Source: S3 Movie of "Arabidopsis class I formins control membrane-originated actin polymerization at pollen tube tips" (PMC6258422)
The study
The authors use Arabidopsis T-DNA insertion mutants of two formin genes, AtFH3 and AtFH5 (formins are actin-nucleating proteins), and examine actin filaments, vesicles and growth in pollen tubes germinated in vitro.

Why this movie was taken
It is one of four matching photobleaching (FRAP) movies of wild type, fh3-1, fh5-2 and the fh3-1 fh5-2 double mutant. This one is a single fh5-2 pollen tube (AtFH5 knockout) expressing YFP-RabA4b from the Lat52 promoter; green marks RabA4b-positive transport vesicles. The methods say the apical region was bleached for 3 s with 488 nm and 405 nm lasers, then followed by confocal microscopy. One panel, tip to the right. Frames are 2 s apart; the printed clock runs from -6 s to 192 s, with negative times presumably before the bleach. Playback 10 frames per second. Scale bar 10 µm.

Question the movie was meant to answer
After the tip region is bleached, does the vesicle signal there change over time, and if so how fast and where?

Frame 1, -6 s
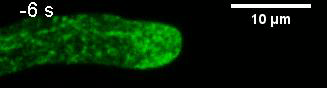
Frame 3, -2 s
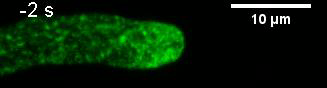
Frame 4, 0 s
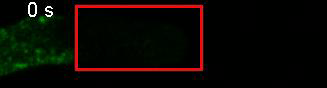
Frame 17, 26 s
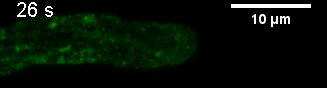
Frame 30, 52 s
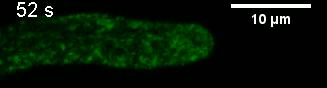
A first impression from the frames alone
The first apical haze may be the resident vesicle pool partly re-lit, tracing its own export. Seen: 4 s after the bleach, fine haze lies in the apical 6-8 µm while the zone between it and the unbleached shank is darker. The notes then track its rear edge backward along the axis at about 0.5 µm/s. The haze sits where the old pool sat and precedes resolved puncta there. Established: YFP has reversible dark states, and violet light can return some dark molecules to fluorescence; this bleach used 405 nm as well as 488 nm. Inference: besides fast cortical delivery or cytosolic RabA4b loading, part of the haze may be original vesicles regaining fluorescence. It would then act as an accidental pulse label of vesicles leaving the apex, and would inflate the earliest apparent delivery. Incomplete bleaching could leave a similar pattern.

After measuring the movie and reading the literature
Bleached pollen tube tip is never fully dark
The faint glow at a just-bleached pollen tube tip is already half present in the first frame after bleaching; in this one mutant tube a brighter band then moves backward from it, but whether old vesicles re-lit or carried that light cannot be told from the movie.

Whether old vesicles re-lit cannot be decided here: the needed control, a fixed or wholly bleached tube under the same lasers, is not among these movies.

What is seen is narrower. The fh5-2 haze is real: at 4 s the apical core reads about 12 grey levels against 6-7 behind it. It is not new at 4 s, because 54% of the core signal is already in the first frame after bleaching. The same holds in the other three tubes (54-66%; 4 of 4). Incomplete bleaching, which the first reader named as an alternative, is the simplest reading, but light regained before that frame would look the same.

The reader's own test was whether the haze is a scaled copy of the old pool. In fh5-2 (1 of 4 tubes) core signal is a nearly constant fraction of pre-bleach signal along the tube, 5% at 0 s to 10% at 6 s. Several measurements go against a strong claim. Distance along the tube predicts the haze as well as the old pattern does; with that trend removed r falls to 0.32 at 4 s. Growth after 2 s follows the old pattern weakly (0.32-0.47), and not at all across the whole width. Core and cortex also part company.

The further rise by 4 s ranges from 1.8 to 5.7% of pre-bleach signal between tubes. A pure fluorophore effect should vary less, but residuals of 2-10% show unequal bleaching, so this argues against re-lighting as the main source without excluding it.

The retreating edge needs splitting. A motionless profile that merely brightens reproduces the 10-level edge from 2 to 10 s, so that part need not be movement. Afterwards the crest of normalised signal does move from x 135-140 to 91 by 28 s, at a few tenths of a µm/s. That is seen clearly in fh5-2 only; WT and fh3-1 lack it and the double is ambiguous. The band brightens from about 25 to 33, and signal present at 4 s could be at most about 30% of that at 24 s. So a fixed pulse label is unlikely as the main account, though the band's own make-up is untested. Backward RabA4b movement from the tip is already described, and photoswitching artefacts in FRAP are known.

The source passages and Fig 3 do not discuss this; panel D skips from 0 to 30 s. A few percent is small beside recoveries of about 57-75% at 120 s, so its conclusion is probably untouched (inference).

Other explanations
Dark-state (405 nm/YFP) return as main source of the 4 s haze: for, fh5-2 core proportionality and the laser settings; against, apex return by 4 s differs threefold between tubes (1.8-5.7%) under one stated setting, increments from 2 s follow pre weakly, the rise stays near linear to 16 s. 0.1 main; 0.4 that some contributes. If bleaching were equal the smallest return would cap it near 1.8% of pre (a fifth of the haze), but residuals of 2-10% show it was not equal, so this is no firm cap. If return occurs before the first frame, this rival gains.
Cortical delivery: for, cortical fractions fall with distance from the shank; against as first source, the in-plane 15-level front is still at x 79-85 at 6-10 s; out-of-plane cortex unseen. 0.2 main before 6 s.
Cytosolic RabA4b loading, 0.2 of the added rise, and z-exchange, 0.35: same in-place pattern, one plane cannot separate them.
Backward edge is a thresholding effect: 2-10 s yes, plausible (0.6); 10-24 s no (0.1), since the normalised crest moves.
Fixed pulse label exported from apex: against, band and totals brighten; 0.1 as main account, minority share not excluded.
Codec artefact for the haze itself: 0.03.

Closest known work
Nearest opened: PMC4169462 (passages): H2B-GFP FRAP has an artefactual fast component about 15% against about 1% with TMR-Halo; photoswitched fraction 6.5-16%, larger with weaker bleaches; cites Sinnecker 2005 (not opened). Same: reversible dark states can inflate early recovery. Different: GFP, nuclei, no vesicle flow. Left as new: only the numbers for these four tubes, and no demonstration of photoswitching.
PMC4571581 (passages): eYFP off states reactivated by UV; in vitro.
PMC7744591 (passages): RabA4b vesicles reach the tip along cortical bundles, then some move toward the base; matches the late band, which is therefore a known kind of flow.
PMC5293803 (passages): review of tip FRAP; cites Bove 2008 (not opened).
PMC4892729 (opened by word search): no FRAP or RabA4b match.

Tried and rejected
Rejected: frozen codec blocks. Weakened by checks: scaled copy as more than a gradient (detrended and 2 s-base tests; whole-width blocks); rear edge at 2-10 s as movement (static brightening model); my earlier statement that no other tube shows a backward edge (fh3-1 does at one threshold). Set aside: 0 s whole-width values, because the drawn red box touches tube pixels. Positive control for the moving crest: fh5-2 itself at 10-24 s; for flatness: sloped shank-side refill is detected in the double core.

